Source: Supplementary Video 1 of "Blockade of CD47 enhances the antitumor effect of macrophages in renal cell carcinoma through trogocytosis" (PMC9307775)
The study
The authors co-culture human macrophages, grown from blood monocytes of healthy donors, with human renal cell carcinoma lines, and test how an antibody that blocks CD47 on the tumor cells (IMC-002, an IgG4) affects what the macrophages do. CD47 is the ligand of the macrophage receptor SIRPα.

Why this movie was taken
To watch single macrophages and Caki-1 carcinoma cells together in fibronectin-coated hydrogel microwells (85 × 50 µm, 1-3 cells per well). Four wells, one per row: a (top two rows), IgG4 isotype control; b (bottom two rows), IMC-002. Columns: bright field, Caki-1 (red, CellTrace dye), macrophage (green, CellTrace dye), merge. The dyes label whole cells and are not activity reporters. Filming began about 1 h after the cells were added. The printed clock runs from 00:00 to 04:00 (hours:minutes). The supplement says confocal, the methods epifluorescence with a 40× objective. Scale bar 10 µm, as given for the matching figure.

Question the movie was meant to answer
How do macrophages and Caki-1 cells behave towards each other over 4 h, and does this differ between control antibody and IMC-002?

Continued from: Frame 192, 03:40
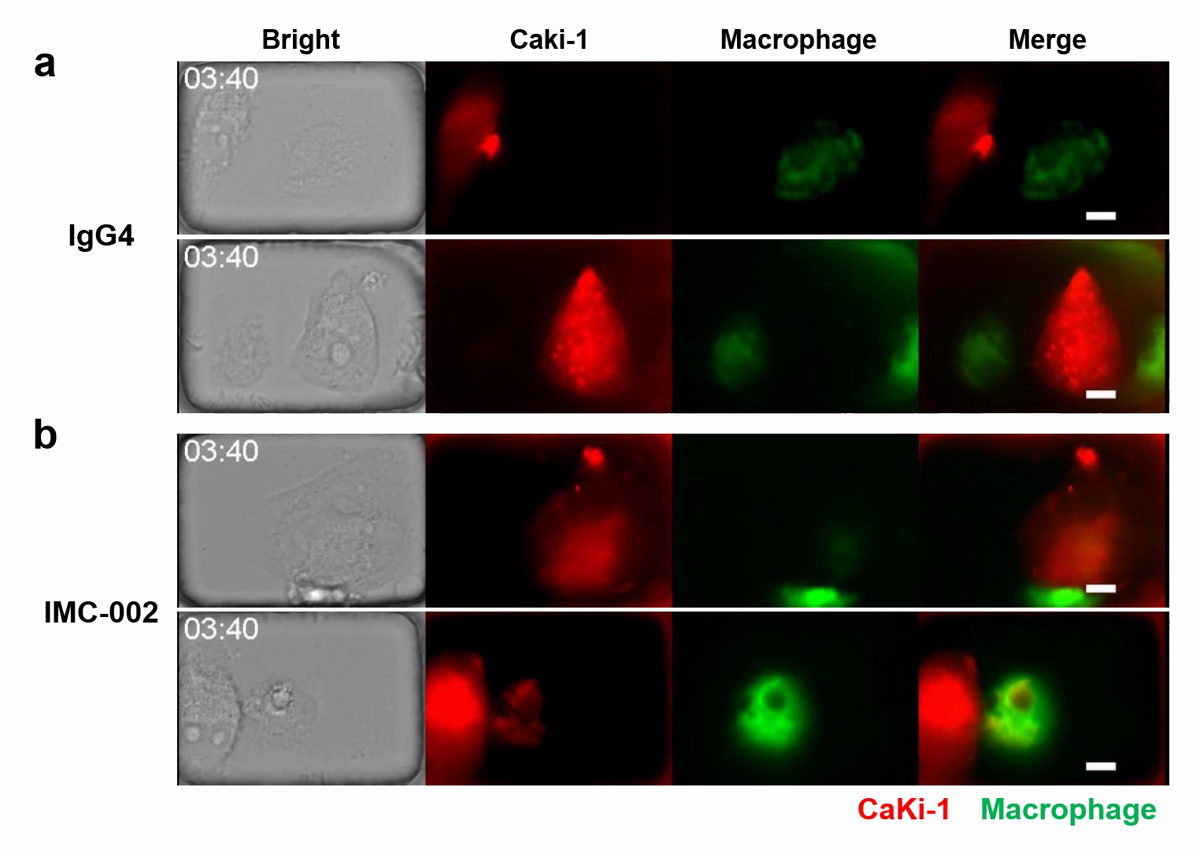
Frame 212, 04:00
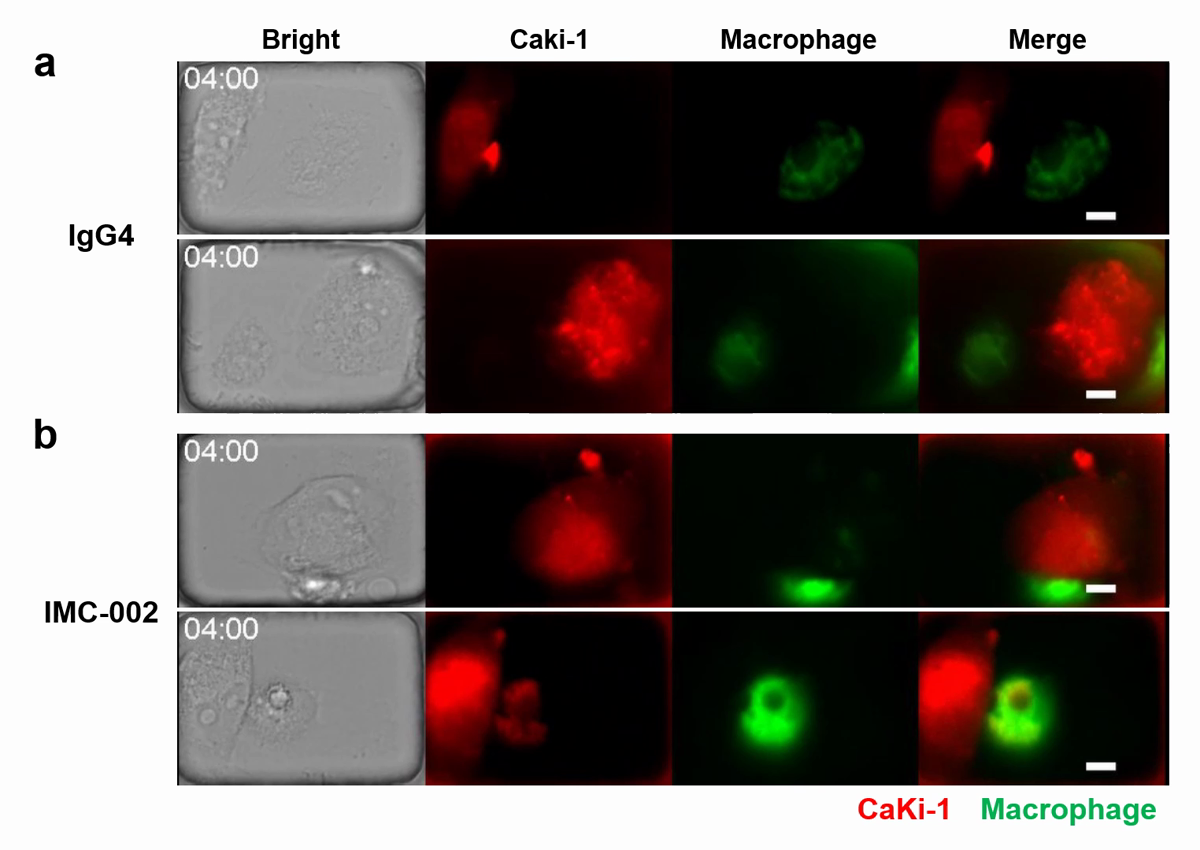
The second IMC-002 macrophage ends the movie still holding its refractile cargo and Caki-1 signal, while the neighboring tumor cell remains intact and mobile. The cargo's hole now holds less Caki-1 dye than the cytoplasm beside it, which suggests dye has left the phagosome, although complete digestion is not shown. The separate Caki-1 patch persists too, fitting retained membrane (trogocytosis) with a possible contribution from the phagosome. From 03:50 the Caki-1 cell bulges back toward the macrophage and extends a small bead-tipped process above it.

In the first IMC-002 well, the Caki-1 cell draws its broad sheet into a rounder body over a macrophage that stays a small refractile clump without a cup. Discrete, faint spots of macrophage dye lie over the tumor cell, probably pieces or processes of the failing macrophage. In the second control, the Caki-1 cell blunts its tapered tip and spreads into a scalloped sheet with clumped dye, clear of its macrophage. The first pair stays separated.

No macrophage engulfs a whole Caki-1 cell over 4 h. Only the IMC-002 macrophages show clear tumor-derived signal and end beside their tumor cells, but two wells per arm, with one phagosome predating filming, cannot establish an antibody effect.

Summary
Each pairing sets macrophage engulfment, normally restrained by tumor CD47 acting through SIRPα, against a tumor cell that adheres, contracts and crawls. The Caki-1 cells drove most changes in contact, probably through actomyosin contraction and adhesion turnover. Control tumor cells retracted and respread (00:30-00:55). One pressed against its macrophage from 02:10 without provoking a cup or leaving dye, then left after 03:15. The other control macrophage spread 6-7 µm toward its tumor cell by 01:20, then withdrew. In the first IMC-002 well, the Caki-1 cell met the macrophage by 00:35, after which tumor dye appeared over it. The tumor cell rounded beside it (01:10), then respread over it from 01:45, pushing it toward the wall; the macrophage's thin arm (01:40-02:35) was probably a stretched margin. The macrophage ended as a small refractile clump (from 03:25). In the second, the macrophage already enclosed a 10 µm dyed body at 00:00. The large Caki-1 cell overlying it rounded away at 01:30. The macrophage condensed around its cargo by 02:40 and acquired a second patch of Caki-1 signal from 02:30, still present at 04:00.

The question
The movie answers partly. It clearly shows behavior: tumor cells make and break contacts, and no macrophage newly engulfs a whole Caki-1 cell. Control macrophages gain no clear tumor dye, even during an hour of close contact (02:10-03:15), and both end about 11 µm from their targets. Both IMC-002 macrophages gain Caki-1 signal where they touch the tumor cell (arrowheads from 00:35 and 02:40), and bleed-through is unlikely because the same macrophages were equally labelled beforehand without it. Trogocytosis fits; macrophages do nibble antibody-coated cells in other systems, more so when the target's cortical tension is low [PMC12716991]. This direction fits a lifted CD47 brake. However, the phagosome predates filming, its cargo's origin is unknown, and the first IMC-002 well simply had longer contact. Two wells per arm cannot establish an antibody effect.

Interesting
1. The phagosomal cargo loses about half its Caki-1 dye between 02:45 and 03:05, and signal then lies beside it in the cytoplasm. The second patch begins earlier, at 02:30, while the cargo is steady, so nibbling probably came first and digestion or leakage may have added to it. Moderate confidence, because focus and position shifts matter. Test with a pH-sensitive cargo dye, a separate tumor membrane label and confocal stacks.

2. Caki-1 cells become near-spherical and respread without dividing in both IMC-002 wells (01:10, 01:30), but in neither control. CD47 binds integrin αvβ3 in other cancer cells [PMC12786276], so antibody binding might loosen adhesion; chance is equally plausible. Low confidence. Test Caki-1 alone with IMC-002, its Fab or CD47 knockout, scoring rounding and adhesions.

3. The first IMC-002 macrophage shrinks from a spread cell to a crescent and, between 03:20 and 03:30, to a refractile clump, with faint spots of its dye over the tumor cell. The tumor cell's spreading displaces it and may detach it, or it may be dying. High confidence in the change, low in its cause. Test with viability and actin reporters, plus macrophage-only wells with IMC-002.

